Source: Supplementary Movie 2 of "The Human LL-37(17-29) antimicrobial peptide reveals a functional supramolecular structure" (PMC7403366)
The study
The authors examine residues 17-29 of human LL-37 (hLL-37 17-29), using crystallography, electron microscopy, point mutants, bacterial growth assays and confocal imaging, to ask how the peptide's structure relates to its effect on bacteria.

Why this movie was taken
To follow the peptide and living bacteria over time. Micrococcus luteus in LB medium were stained with the DNA dye Hoechst 33342 (blue) for 10 min. FITC-labelled hLL-37 17-29 (green) was added to 30 µM just before imaging. Brightfield is grey; blue and green overlapping may look cyan. Single panel, confocal microscope, 40x water objective, room temperature, one image every 10 min; the printed clock (h:min:s) runs from 00:00:00 to 02:30:00. The green channel was smoothed with a Gaussian filter, and brightness and contrast were adjusted. The white scale bar's length is not given in the text available. No untreated control is shown in this movie.

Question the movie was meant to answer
Where is the labelled peptide relative to the bacteria over time, and do the peptide and DNA-dye signals change?

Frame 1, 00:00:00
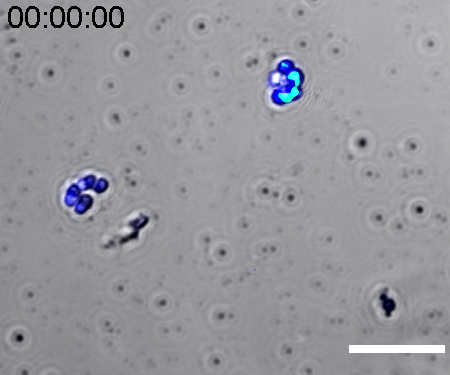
Micrococcus luteus is a Gram-positive coccus whose daughter cells stay attached after division, and the two stained groups here are such clusters of round, paired cells. Each cell has a thick peptidoglycan wall around a single membrane. Wall polymers and membrane lipids are rich in negative charge, which attracts cationic peptides such as hLL-37 17-29. From other work, this fragment forms an amphipathic helix that can self-assemble, and such peptides commonly disturb membranes. Hoechst enters cells and reports accessible DNA, so the experiment asks where the FITC-peptide accumulates and whether DNA staining changes with it.

The clusters already differ in the first image. In the upper one, strong Hoechst signal fills most cells and FITC-peptide sits in intense patches over several of them, leaving neighbours with little or none. The lower-left cluster has weaker Hoechst and no detectable peptide. Binding has thus begun within the short delay after addition, but unevenly, perhaps because some cells were already leaky or met peptide aggregates first. Smoothing and saturated contrast prevent separating wall, membrane and cytoplasm. The two dark clumps carry little Hoechst and may be debris, aggregates or damaged cells. Nothing here establishes which cells are alive.

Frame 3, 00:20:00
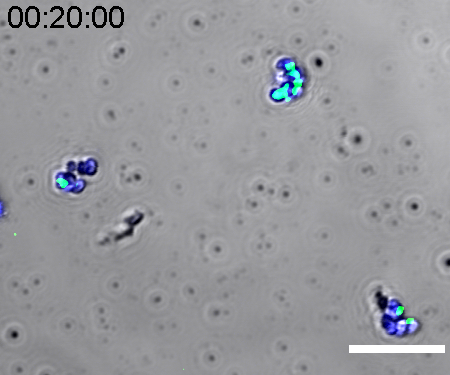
The peptide now marks cells in every stained cluster, though still only in patches. The lower-left group, peptide-free at the start, had signal on cells at both of its ends by 10 min and keeps one strong patch at 20 min. Because this loosely held group turned between images, the changing patches may reflect different cells entering the focal plane rather than peptide letting go. In the upper cluster, peptide covers over 40% more area than at the start. Hoechst is already falling there, by about a third, both under the peptide and in the peptide-free parts. Greener-looking patches therefore do not by themselves show DNA loss where the peptide sits.

A third cluster appeared by 10 min and now rests against the right-hand dark clump, with peptide at two cell edges and weaker Hoechst than on arrival. M. luteus is non-motile and divides too slowly for growth to explain this, so it drifted in. Its displaced peptide crescent at 10 min probably reflects movement between channel scans. Both dark clumps remain without detectable peptide, which weakens the idea that they are FITC-peptide aggregates.

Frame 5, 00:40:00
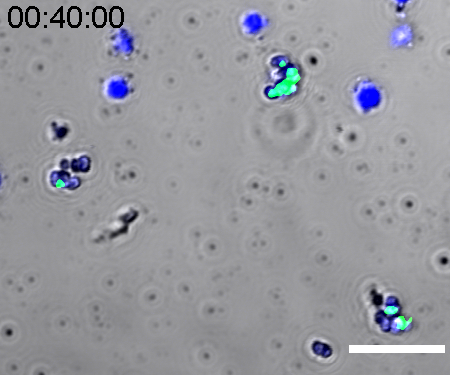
The resident clusters are losing Hoechst signal while FITC-peptide holds or spreads. In the upper cluster, peptide now forms an almost continuous band, about 60% larger in area than at the start, and Hoechst is down by roughly half both under the peptide and outside it. Peptide damage could cause this through DNA loss, altered DNA packing or dye displacement, but it would have to act as strongly where no peptide is visible. In the lower-left cluster, too, the peptide-free cells have dimmed since 20 min as much as their peptide-bearing neighbours. Photobleaching or dye efflux therefore remains a strong alternative; a pump in another Gram-positive bacterium exports Hoechst (PMC4634932). Bleaching alone explains poorly a small pair below, which was already dim and peptide-free when it appeared at 30 min. A peptide-free body that arrived above the lower-left cluster at 30 min lost about half its Hoechst within 10 min and now looks like the two original dark clumps. Turning or defocus could explain this, but such clumps may be bacterial material.

Fresh clusters have meanwhile entered the imaged plane, probably by settling or drifting in, and several carry intense Hoechst but no detectable peptide. Sharing the same medium has evidently not ensured labelling; they may be less permeable, or the peptide may already be depleted onto other cells. Their brightness may also reflect less laser exposure.

Peptide at the lower-right cluster nearly vanished at 30 min and returned by 40 min, so such fluctuations cannot be read as steady uptake.

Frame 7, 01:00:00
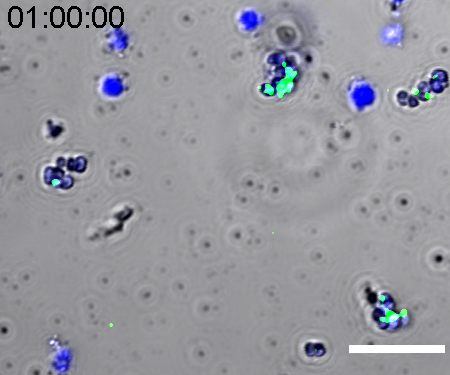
FITC-peptide is seen only on cells with fairly weak Hoechst, while the strongly stained groups still bind none, yet both kinds are slowly losing Hoechst. Over these 20 min the upper cluster's peptide-free parts fade by about a tenth, and a peptide-free bright group near the top fades by a similar amount. The most compact bright groups seem steadier, but their signal is saturated, which hides fading. Loss of Hoechst therefore does not require visible peptide, and the bright groups mostly arrived bright rather than having resisted a change.

A peptide-bearing group entered at the right edge by 50 min with weak Hoechst, and probably the same group is now a chain with smaller peptide spots at cell margins and junctions. It had little exposure in this field, so photobleaching alone poorly explains its dimness, unless it was already being exposed out of focus. Peptide-associated DNA loss or dye displacement could explain it. So could dye efflux, because the lower pair also arrived dim but without visible peptide. That pair now shows a single faint speck.

The upper cluster keeps its peptide, now in broken patches, whereas the lower-right cluster's signal again dipped and recovered. The few specks in the medium could be small peptide aggregates or noise.

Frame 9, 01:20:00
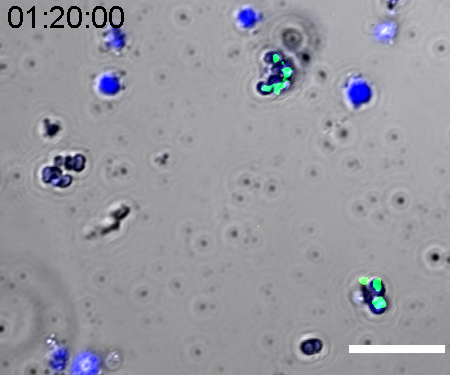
FITC-peptide is still held on the dim cells, but its attachment is patchy and the signal is now falling on the resident clusters. In the upper cluster the peptide area held through 01:10 and then shrank by about 30% by 01:20, as the broad band below broke into smaller pieces. The top cell, labelled in several earlier images, regained a patch by 01:10 and keeps it. The left cluster's patch enlarged at 01:10 and then vanished entirely by 01:20, with its cells barely rearranged, so turning explains this poorly; release, FITC bleaching or a slight focus change could. The bright groups dim a little in the same image, which favours a focus or illumination shift as part of the cause. The lower-right group has reoriented with its peptide area increased, so the fall is not general, and its off-cell patch probably reflects movement between channel scans.

The dim cells keep their round outlines, so there is no visible lysis. A thick wall could preserve shape even over a damaged membrane. The right-hand chain was gone by 01:10 without remnants, which suggests drift.

Another Hoechst-bright, peptide-free group has appeared at the lower left, beside the one that arrived at 50 min. The bright groups lack resolved cell outlines, however, so they may lie outside the focal plane, making their lack of peptide less certain than I implied.

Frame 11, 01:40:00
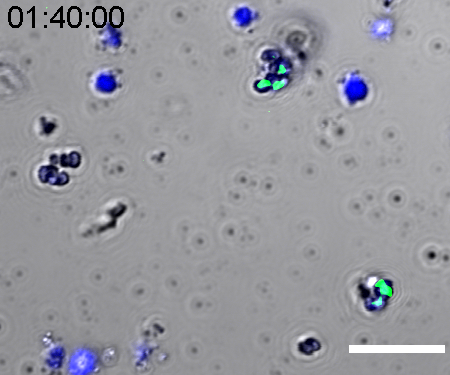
The resident clusters now show less FITC-peptide, and on any one cell it hovers around what can be detected. The upper cluster's peptide area has halved since 01:00: the top cell's patch shrank to a speck, so I was too confident that it was kept, while lower patches persist. The left cluster regained a small spot at 01:30, at the junction where its patch had sat before, and lost it by 01:40, its cells barely moving. Hoechst dipped in the bright groups at 01:40 as well, so a slight focus or illumination shift may have pushed weak peptide below the display threshold. FITC bleaching or slow release could add to the decline. The lower-right group turned further, its peptide merging into a band along adjoining cells and then separating again.

A small stained group with a peptide patch just beside it drifted through at 01:30, and a ragged, peptide-free group settled at the lower edge.

Hoechst still declines, more slowly than in the first 40 min, in dim and bright groups alike. The lower pair, which had only faint specks on or beside it at 01:00 and 01:10, shows no peptide now, so dye loss and visible binding remain loosely linked. Intact outlines again give no sign of lysis, but neither do they establish viability.

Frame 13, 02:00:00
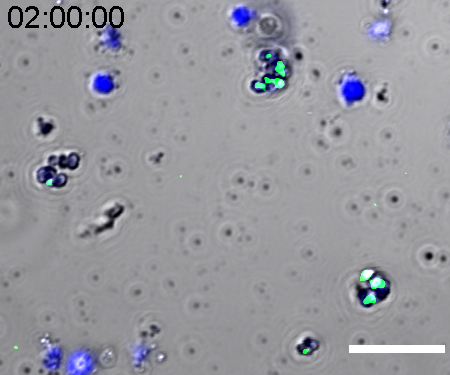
FITC-peptide returns on cells that had seemed to lose it. The left cluster's junction spot is back at the same site and has held for two images, supporting a small retained pool near the detection limit. Hoechst in the bright groups partly recovered by 01:50 too, which fits a passing focus or illumination change at 01:40. Peptide on the upper cluster spread into a band and then split into patches, with the top cell's patch clear again, but its area stays well below that at 01:00. The small lower pair showed a speck at its edge by 01:50 and has a larger spot at 02:00. It turned meanwhile, so the spot may be new binding or a labelled face coming into view; it had only faint specks before. The dim clump above the left cluster remains peptide-free, so weak Hoechst and visible peptide still do not always coincide.

The lower-right group now carries three patches; the off-cell one at 01:50 again probably reflects movement between scans. Specks in the medium, far from cells, have become more frequent: four or five in each of these images, against none to three before. They may be small peptide aggregates formed in the medium or shed from cells, or noise, so modest gains are not secure uptake. Bright groups remain peptide-free, and no lysis is visible.

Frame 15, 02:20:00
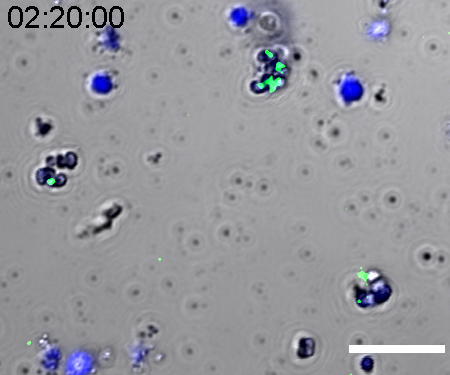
FITC-peptide stays on the firmly settled clusters but comes and goes on the loosely held ones, so its apparent stability may partly reflect how still the cells are. The upper cluster, which barely moves, keeps peptide on the top cell and along the lower cells, where patches merge again. The left cluster has now held its junction spot for four images, at 02:10 stretched onto the adjoining cell, which supports a retained pool.

The lower-right group dropped to two small patches by 02:10. At 02:20 it has specks on its cells and a larger patch just beside them. Movement between channel scans could displace that patch, but released or aggregated peptide is also possible. The small lower pair lost its spot by 02:10 while turning, so its labelling was brief or faced out of view. Isolated specks in the medium are more numerous than at any time before 02:00, six to eight per image, which favours peptide aggregates somewhat over constant noise.

A round, moderately Hoechst-stained body without detectable peptide has appeared nearby, probably by drifting in. Hoechst continues to fall slowly in several groups, including peptide-free bright ones, and there is no visible lysis.

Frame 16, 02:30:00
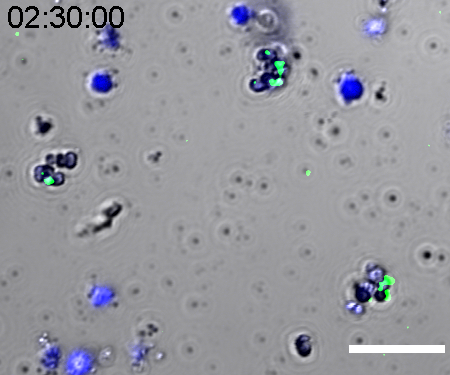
At 2.5 hours, FITC-peptide is still bound in local patches, with no sign of spreading evenly through the bacteria. The left cluster has kept its junction spot for a fifth image and shows a second speck on the adjoining cell, probably a retained pool in the envelope or between cells. In the upper cluster the peptide area is the smallest of the movie: the top patch shrinks and the end cell at the foot keeps only a speck, while patches on the adjoining cells persist. The lower-right group rearranged again, and its peptide now lies mostly along cells on one side. This favours movement between scans over release for the off-cell patch at 02:20, although the specks still scattered through the medium keep aggregates possible.

Another Hoechst-bright, peptide-free group drifted in, as the round body left. Time in this medium therefore does not by itself remove Hoechst, but the newcomer has had less laser exposure and is poorly focused. The resident groups, bright ones included, have all dimmed since they were first seen. Without an untreated control, the dimming cannot be assigned to peptide, and intact outlines do not show survival.

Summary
*Micrococcus luteus* cells stay attached after division, so the cationic peptide meets clusters of thick-walled cocci whose negatively charged envelopes probably attract it. FITC-peptide was already on several upper-cluster cells at 00:00, overlapping strong Hoechst, while the left cluster had none. By 00:20 it marked cells in every stained cluster then present. On the upper cluster its area grew by about 60% by 00:40, held until 01:10, then fell by half or more by 01:40 and, after a partial recovery, again by 02:30. Hoechst fell by roughly half there by 00:40, under the peptide and outside it alike, then kept falling more slowly. Bright, peptide-free groups drifted in from 00:30, and most of them dimmed too, although saturation hides part of this.

Peptide fluctuated on the lower-right group as it turned. The left cluster held a patch at one junction from 00:20 to 01:10, lost it at 01:20, regained it briefly at 01:30, and held it from 01:50 onward. The lower pair showed faint specks around 01:00 to 01:10 and a clear spot only at 01:50 to 02:00. Peptide therefore bound early and locally, without steady uptake or even spread. Small specks in the medium became commoner after 01:50. Cell outlines persisted without visible lysis, but viability was not measured.

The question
The movie answers this partly. FITC-peptide lies on or in some bacteria from 00:00, as patches over cells, margins and junctions, and is still there at 02:30. Envelope binding and entry cannot be separated at this resolution with smoothing. On the upper cluster the peptide signal rises, plateaus and declines (00:00, 00:40, 01:10, 01:40, 02:30); elsewhere it fluctuates. Hoechst drops fastest in the first 40 min. From 00:40 to 02:30 it falls by a further 30 to 50% or so in peptide-bearing areas, in their peptide-free neighbours and in a peptide-free bright group whose signal is barely saturated. This parallel loss gives no evidence that visible peptide speeds dimming. It is compatible with bleaching, dye efflux, or damage by peptide too faint to display. Cells that arrived already dim at 00:30 and 00:50 argue against bleaching in this field as the only cause. An untreated control is missing, and the bright groups are poorly focused.

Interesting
1. Peptide favours some cells over attached neighbours (upper cluster, 00:00 to 02:30). Those cells may differ in wall charge, membrane potential, growth state or prior damage, or peptide aggregates may have landed there. In *E. coli*, growth-inhibited cells absorb and retain much full-length LL-37, leaving less for others (PMC6298785). The unevenness is clear; its cause here is a guess. Membrane-potential and viability dyes, with a FITC-labelled inactive mutant, would test it.

2. The left cluster repeatedly shows peptide at the same cell junction (00:20 to 01:10, 01:30, 01:50 to 02:30). LL-37 was reported to bind first at the septum of dividing *E. coli* (cited in PMC6298785), so peptide could prefer a division site, or simply be trapped between cells. My confidence in the location is moderate, and in a septal preference low. Super-resolution imaging with membrane and new-wall labels could distinguish these.

3. The left cluster keeps much the same cell arrangement from 00:20 to 02:30, without evident division. This could mean growth arrest, but slow growth at room temperature explains it equally well, so confidence is low. Untreated cells imaged alongside at 30 to 37 °C, then washed and tested for regrowth, would separate arrest, death and slow growth.

